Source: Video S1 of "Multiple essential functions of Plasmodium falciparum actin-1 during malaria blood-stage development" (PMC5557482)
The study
The authors use rapamycin-activated DiCre recombinase to disrupt the actin-1 gene (pfact1) in the malaria parasite P. falciparum growing in human erythrocytes, and examine intracellular development, exit from the host cell (egress) and invasion.

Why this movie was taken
To compare mature schizonts (multinucleated parasites inside erythrocytes) with and without actin-1 at the end of the cycle. Left panel: DMSO control. Right panel: RAP (rapamycin-treated, pfact1 disrupted). Purified schizonts were held at a late stage for 4 h with 2 µM Compound 1, a reversible protein kinase G inhibitor, which was washed off just before filming at 37 °C. Unstained cells, greyscale transmitted-light images; no fluorescent marker. Images were routinely collected every 5 s, starting 6 min 30 s after wash-off. The printed clock is relative time in minutes:seconds, from 00:00 to 25:10. Scale bar 10 µm. White arrows in the right panel were added by the authors.

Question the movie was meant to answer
After the inhibitor is removed, what do the schizonts and their daughter merozoites do, and does this differ between the two panels?

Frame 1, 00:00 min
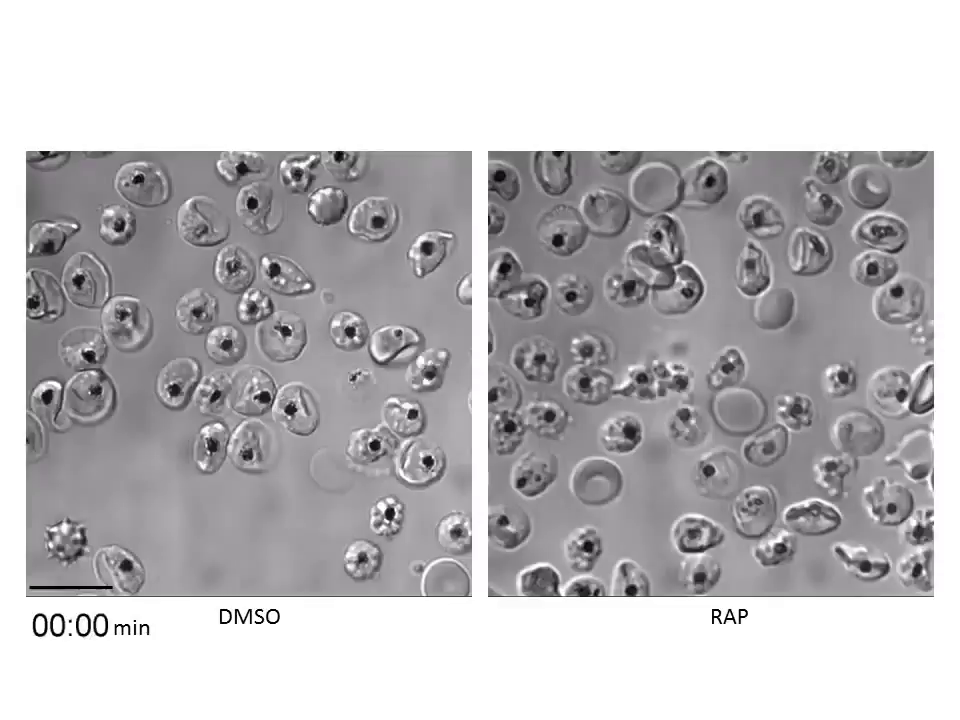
Each panel shows human erythrocytes carrying *P. falciparum* schizonts, parasites that have divided inside a parasitophorous vacuole into a packet of merozoites around one residual body. The dense dark spot in most cells is haemozoin, the crystallised waste of haemoglobin digestion stored in that body, and it marks infected cells; a few smooth discs without it are uninfected.

From other work, protein kinase G triggers egress by releasing calcium and discharging secretory organelles. The protease SUB1 then reaches the vacuole, whose membrane breaks first, followed by the erythrocyte membrane. Compound 1 blocks the kinase, so schizonts mature and wait at this gate; washing it off should release them roughly together. Actin-1 powers merozoite motility and invasion, so the comparison asks whether the parasite also needs it to separate and disperse its daughters.

About 6.5 min after wash-off, most cells in both panels are still intact. Many remain flattened or folded, while others are rounder and lumpy, with merozoites outlined around the pigment. A pale ghost and a small pigment remnant in the control suggest a few cells had already lysed. Several RAP parasites are irregular clumps without a clear host outline, possibly already egressed, but one frame cannot show when or why.

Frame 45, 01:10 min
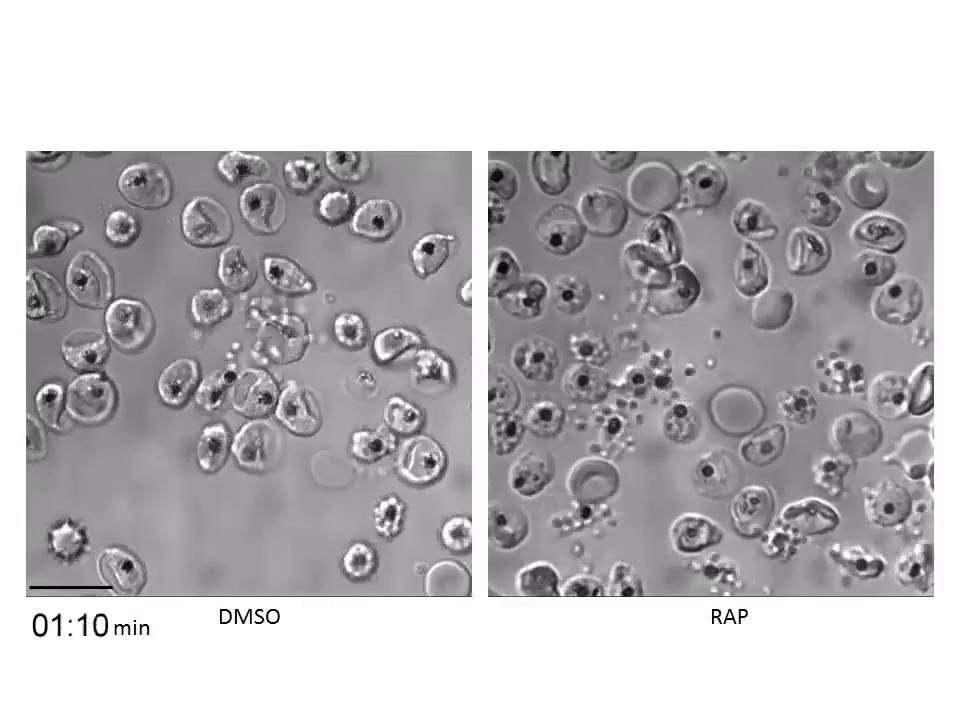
Releasing the kinase block has let egress proceed in both panels, so parasites treated to disrupt actin-1 can still break out of the host cell. Two neighbouring control schizonts rupture in turn, by 00:15 and 01:05. The first brood has left its pigment-bearing residual body by 00:40, and several merozoites gather on an adjacent infected erythrocyte, whose surface looks uneven by 01:10, while a second infected neighbour roughens at its edge. Contact with merozoites may be deforming both, but entry is not visible.

About nine RAP schizonts open, each passing from a compact packet to exposed merozoites within roughly 5-10 s. That abruptness fits sudden membrane failure after a slower, unseen phase of protease action. Some RAP merozoites scatter, while other groups stay packed around their pigment, including one wedged between two infected cells since 00:40, and the clumps present at the start barely loosen. Incomplete separation from the residual body is a plausible cause, though some clusters are only seconds old. The higher RAP count does not show faster egress, because that field holds more cells and the schizonts may differ in maturity.

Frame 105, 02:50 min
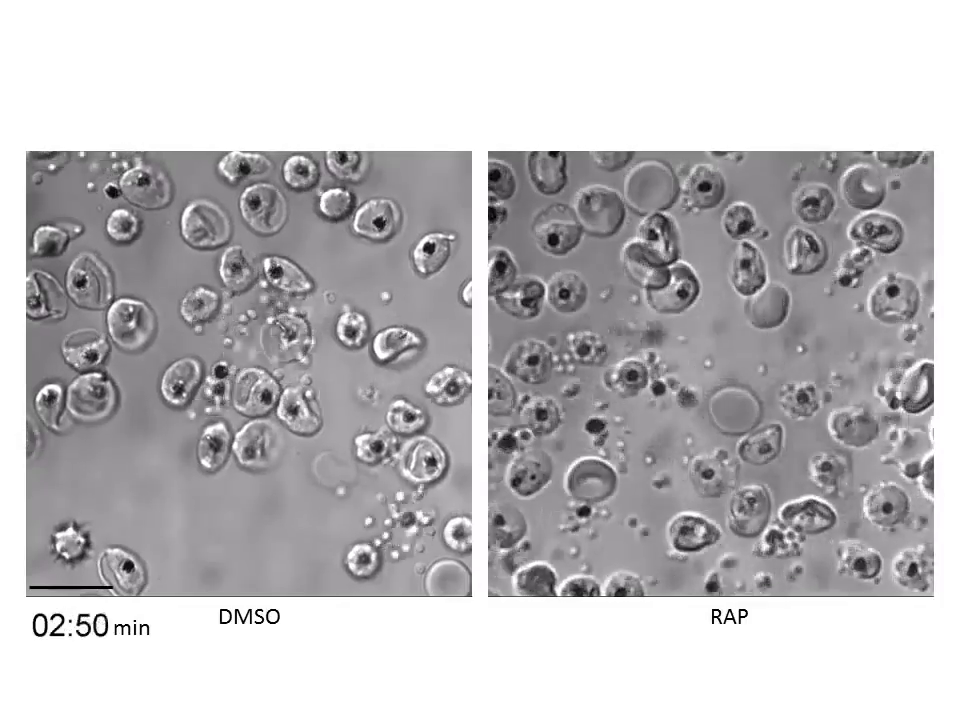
Schizonts are still leaving in ones and twos as the kinase recovers, and bunching after rupture appears in both panels. In the control, a brood released just beyond the upper edge arrives from 01:25, and its pigment body comes to rest against an infected cell. A schizont between two infected cells opens by about 01:50, yet its merozoites stay crowded around their pigment at 02:50, so slow dispersal is not unique to RAP. Another bursts between 02:35 and 02:50, its merozoites already well spread. From other work, the recoiling, curling erythrocyte membrane flings merozoites outward, so this first push need not use parasite motility.

In RAP, about three schizonts open at 01:15 and two more by 02:35. Some clusters thin out, leaving almost bare pigment bodies and drifting merozoites, which weakens any idea that no RAP daughters separate. Yet a brood open since 01:15 still holds a pigment-bearing clump at 02:50, which shifts as a unit, and several older clumps persist. Their merozoites are probably still tethered to the residual body or to each other, consistent with incomplete final division; weak membrane recoil could also contribute. No entry into an erythrocyte is visible in either panel.

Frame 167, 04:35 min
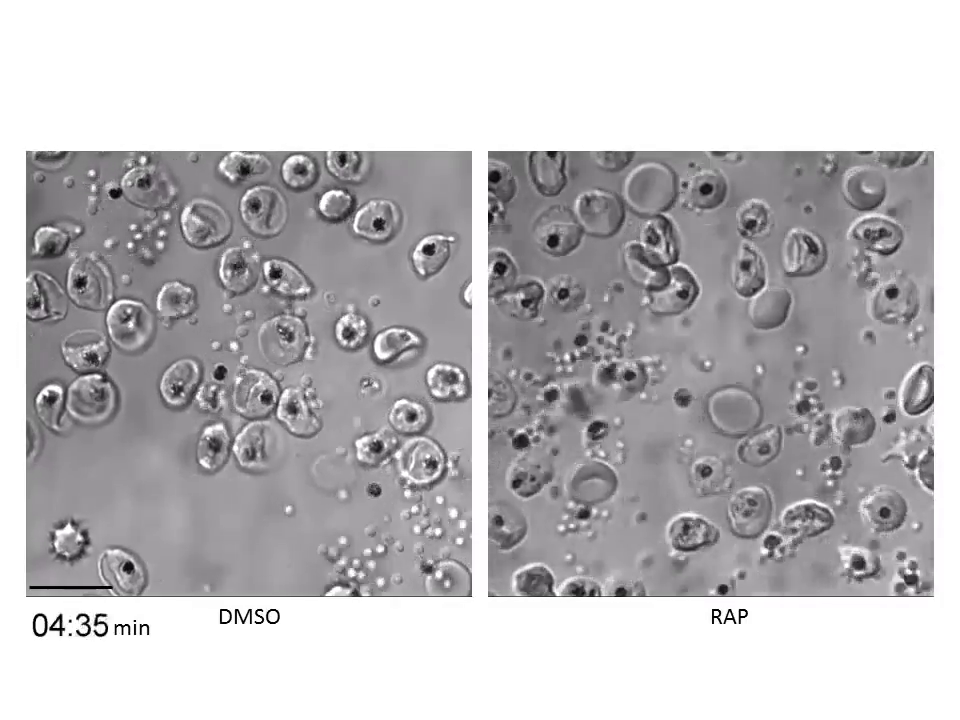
Schizonts in both panels keep completing egress, and the clearest difference is how far their daughters travel. In the control, one schizont at the right edge and a small round one near the upper left open by about 03:55, and a third, near the earlier burst, by 04:05. Their merozoites soon lie apart, many clear of any pigment, as expected when daughters are fully separated before the host membrane opens. The brood between two infected cells remains the exception, still crowding its pigment.

In RAP, at least five schizonts open. One bursts by about 03:00 and scatters within about 20 s, so forceful release can still occur; two on the left open between 03:25 and 03:50 and also shed daughters. Others loosen into short trails or groups beside the residual body. One rosette around pigment holds its form rigidly until 04:25, then breaks up within about 5 s. That suddenness suits a host or vacuole membrane giving way better than tethers gradually failing, so a fixed rosette need not mean linked daughters. Where daughters linger after opening, residual links are a likely cause. Merozoites touch erythrocytes in both panels, without visible entry.

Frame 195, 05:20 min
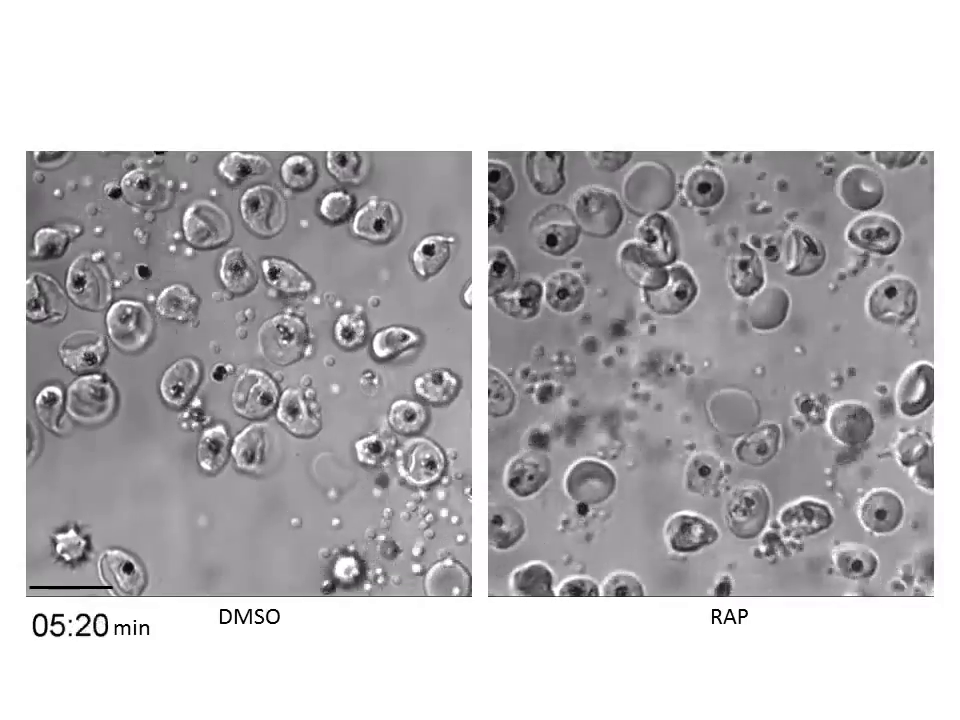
Egress continues in the RAP parasites, and two broods opening in this interval behave differently. One schizont in the left-hand group loses its outline between 04:40 and 04:45, and its merozoites stay together as a compact packet that lifts out of focus by 05:00, so its later fate is lost. A small schizont among intact neighbours, with merozoites outlined around its pigment by 04:55, opens by about 05:05, and by 05:20 several have left a pigment body that has shifted between adjacent cells. Some RAP daughters therefore do separate soon after rupture. Another residual body is nearly bare by 05:20, yet two older groups keep merozoites around their pigment throughout, consistent with tethers that vary from brood to brood.

In the control, the merozoites in two released broods move farther apart, leaving pigment bodies behind, while the brood between two infected cells stays clustered around its pigment. A spiky erythrocyte comes into view beside the lower brood. Invasion can cause such crenation, but so can osmotic or handling stress; another crenated cell was already present, and no entry is visible.

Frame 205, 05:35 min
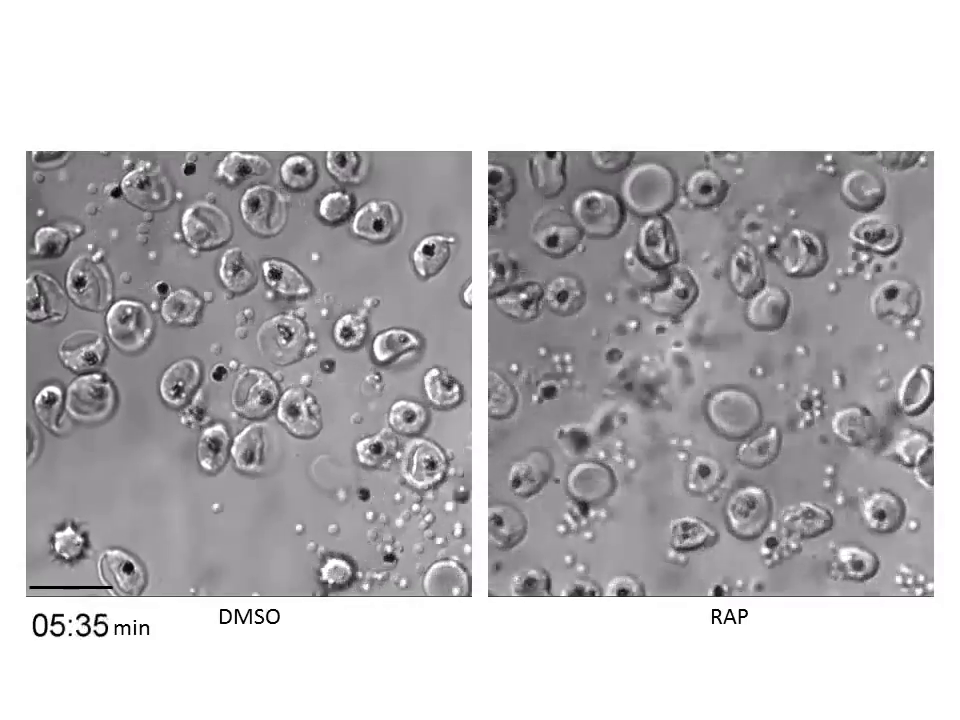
Neither population shows a clear new rupture in these 15 s, so the interval mainly tells us about parasites already released. In RAP, a focus shift turns many merozoites from dark to bright dots, so this change is not a burst of release. It does resolve several broods into individual round daughters: one group still rings its pigment-bearing residual body beside an infected cell, while others lie in small groups a short distance from pigment. Some apparent clumps are therefore loose gatherings of formed merozoites. Fine tethers could still hold the ringed brood together, but they are not visible, and slow diffusion or stickiness could also keep daughters close.

In the control, pigment bodies drift between cells without a surrounding rosette, and the lower merozoites remain well spread, as expected of passive residual bodies left by separated daughters. The crenated erythrocyte beside that brood stays spiky, with no visible merozoite entry, so its cause remains unresolved.

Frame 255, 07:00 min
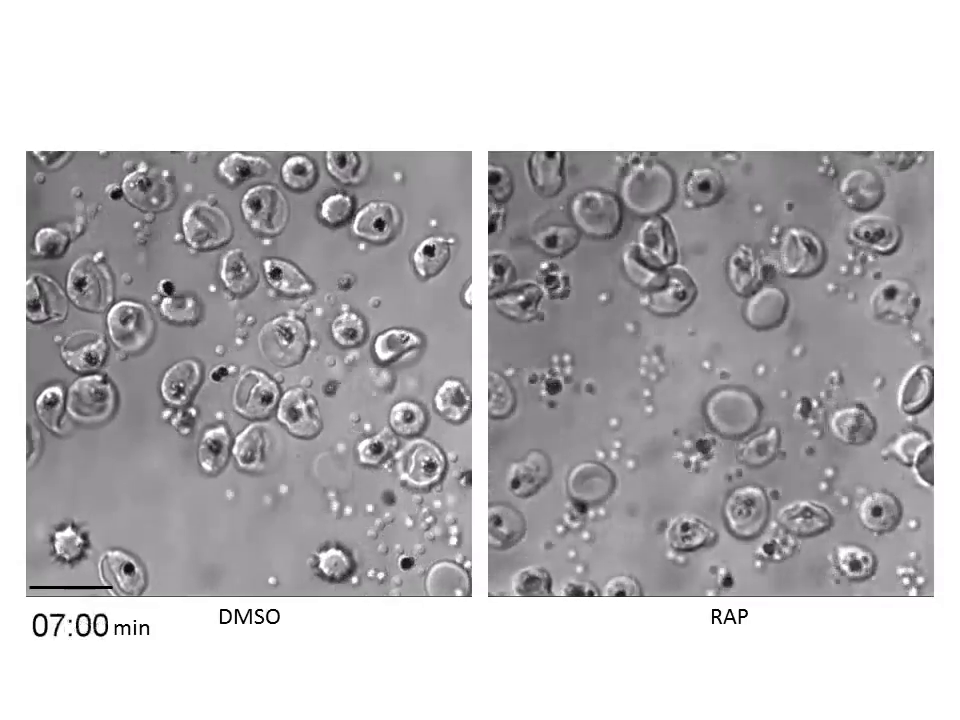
Two more RAP schizonts complete egress, and both broods stay gathered around their residual bodies. One, beside a wedge-shaped infected cell, is intact at 05:50 and open by 06:00; the other, beside a folded infected cell, opens between 06:10 and 06:15. At 07:00, about a minute later, merozoites still crowd the pigment in both. Loss of actin-1 therefore probably matters less for rupture than for freeing the daughters, with incomplete final division a likely cause. An older ring has loosened, however, so retention can be temporary.

Another RAP group holds a small rosette from about 06:15 to 07:00 without visible pigment at its centre. Its merozoites may be linked to each other or to unseen membrane, or simply be resting on the glass, so a pigment tether cannot explain every cluster.

In the control, I see no clear new rupture: most released merozoites remain spread while pigment bodies drift away from them. One control brood, between two infected cells, still crowds its pigment about five minutes after opening, so lingering daughters are not exclusive to RAP. The spiky erythrocyte persists, with merozoite entry still not visible.

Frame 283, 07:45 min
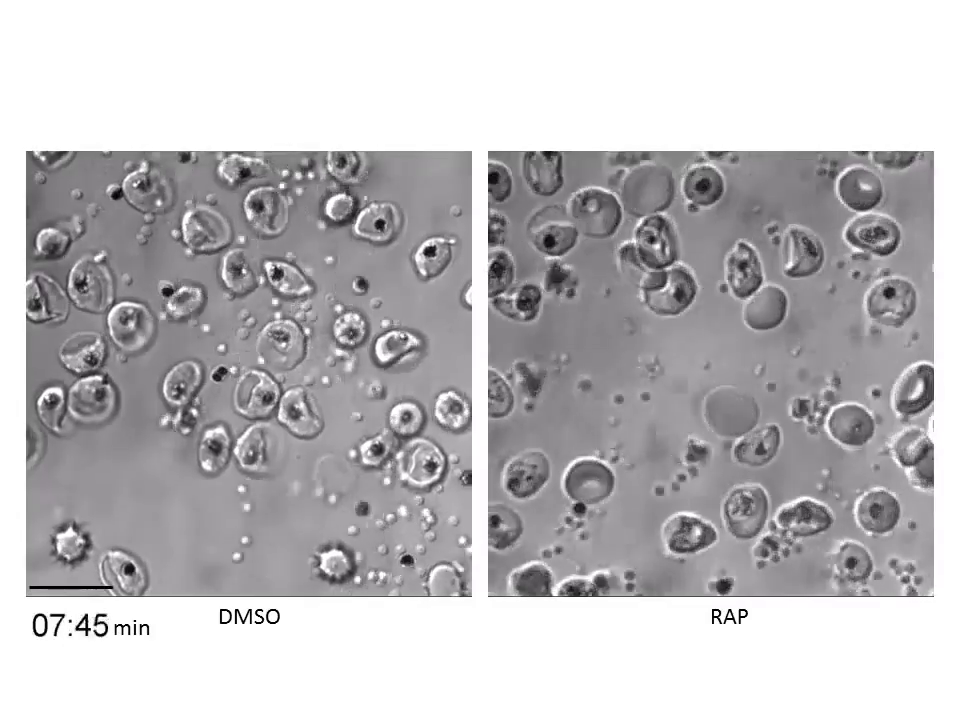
A control schizont at the upper edge completes egress by 07:45: its compact round cell is replaced by a loose group of merozoites spread among neighbouring cells. This is the first clear control rupture in some minutes, so individual schizonts still pass the kinase gate at different times. Its daughters lie apart soon after release, as expected when division is finished before the host membrane opens.

In RAP I see no clear new rupture, but the two recent broods now diverge. Beside the wedge-shaped cell, merozoites leave the residual body as a short trail, with a small clump remaining; beside the folded cell, they still crowd the pigment after about 1.5 min. Variable tethering probably explains this.

The pigment-free rosette and a nearby foursome keep their geometry through 07:35 while other bodies drift, so they are probably resting on the glass or joined to each other. Their fading at 07:45 comes with a focus shift, not dispersal.

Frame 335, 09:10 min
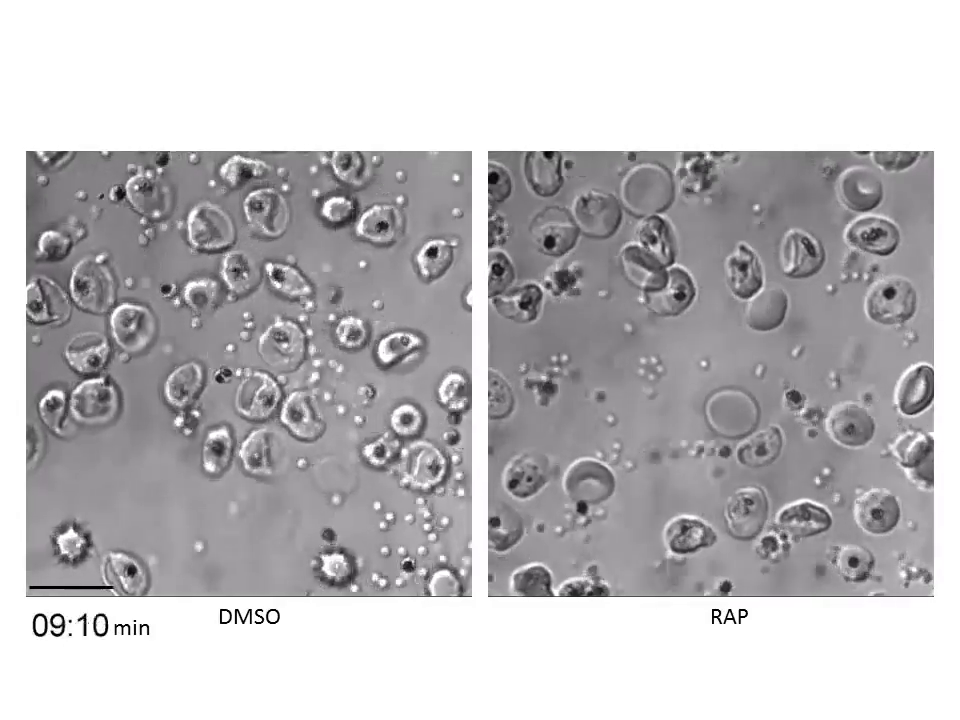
Another RAP schizont completes egress late in this interval, and its daughters again stay bunched. The round cell at the upper edge is still intact at 08:55; by 09:10 a compact cluster of merozoites around pigment replaces it. It is too young to call retained, but older broods strengthen that reading. Beside the folded cell, merozoites still surround the residual body about three minutes after rupture, and by the left edge a brood present since early on shows a clear ring of daughters around pigment at 08:40. Another clump stretches into a line with its pigment body at one end, suggesting drift pulls on weakly linked daughters, though flow alone could string them out. The pigment-free rosette keeps its geometry.

In the control, I see no clear new rupture; merozoites remain well dispersed. One cell beside a loose pigment body changes outline repeatedly, becoming bumpy and then rounder. Merozoite contact may be deforming it, but swelling or membrane weakening could too, and entry is not visible.

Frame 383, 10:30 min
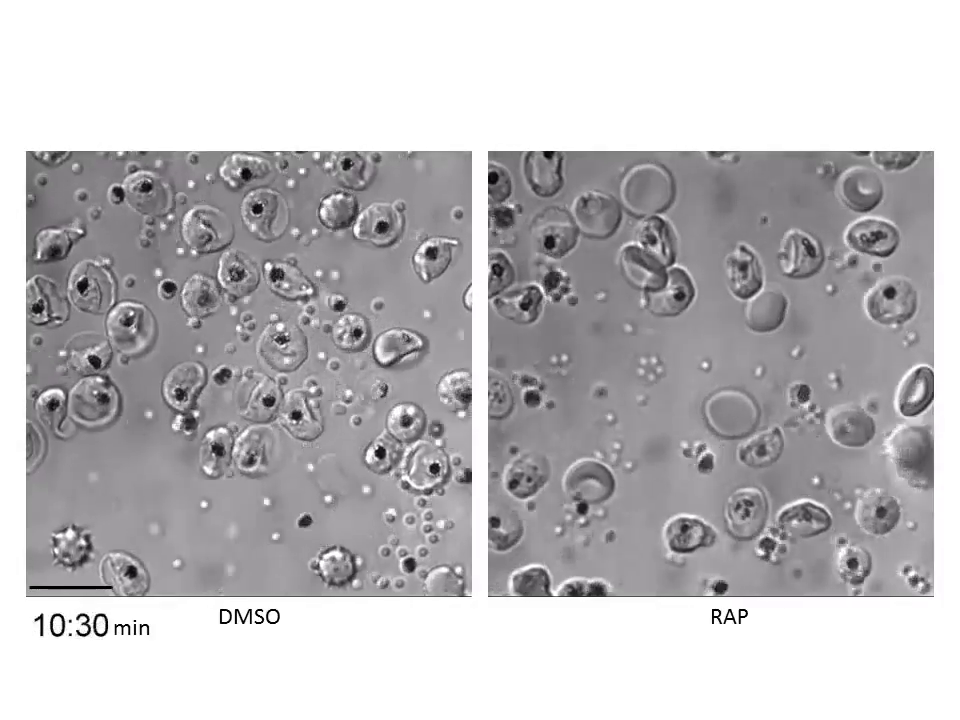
Egress has paused in both panels: I see no clear new rupture, and the interval tests how lasting the separation of daughters is. In RAP, the brood beside the folded infected cell still crowds its residual body more than four minutes after opening, and left-edge clumps shift with their pigment without shedding most of their merozoites. The group drawn into a line at 09:10 gathers into a smaller cluster around pigment by 10:30. That behaviour suits daughters held by elastic or sticky links, probably from incomplete division, although changing drift could also rearrange them. The upper-edge cluster has left view, so its fate is unknown.

In the control, a bare pigment body wanders freely while the lower brood stays spread, probably settled on the glass. The cell that changed outline remains intact with its pigment, so that shape change did not lead promptly to egress. Merozoites touch infected cells and both crenated erythrocytes stay spiky, without visible entry.

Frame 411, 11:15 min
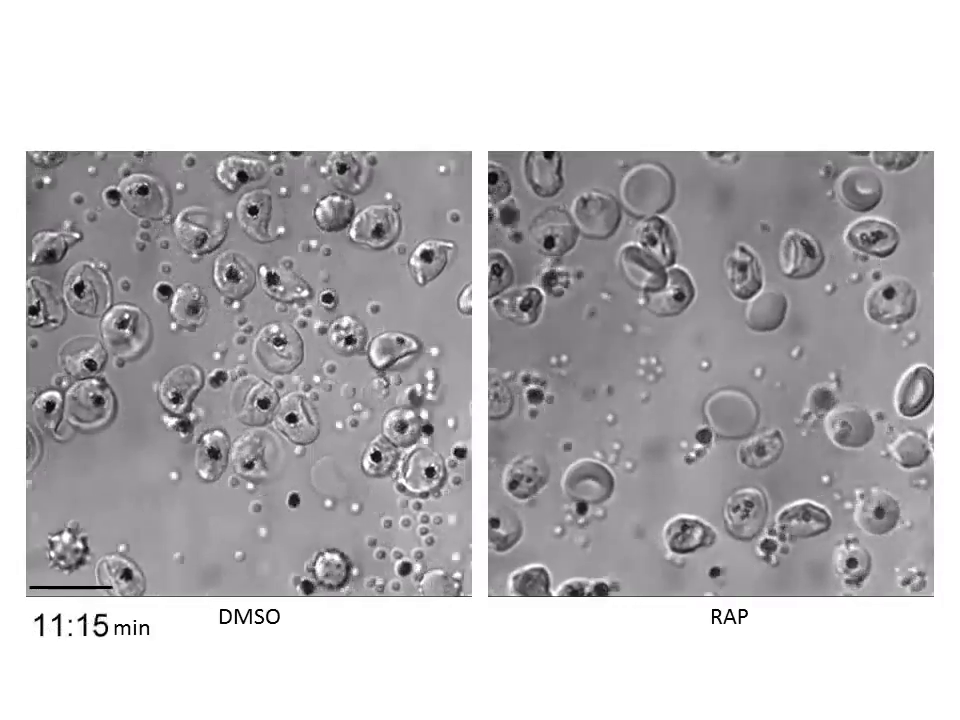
A control schizont at the right edge completes egress between 11:05 and 11:15. Beforehand it is a round cell packed with separately resolved merozoites around its pigment, and for at least half a minute it holds that form. From other work, such rounding and sharpening often accompany vacuole breakdown, with the erythrocyte membrane as the last barrier, but neither membrane is resolved here. At 11:15 the cell is gone and its merozoites are already strung out beyond its former outline, so opening and first spread take 10 s or less. That suits fully divided daughters pushed apart by membrane recoil. A similar speckled, round control schizont nearby stays intact.

In RAP I see no clear new rupture. The brood by the folded cell still crowds its residual body after about five minutes, strengthening the case for lasting retention; another pigment cluster blurs out of focus, so its dispersal cannot be judged. One crenated control erythrocyte looks less spiky, without visible merozoite entry.

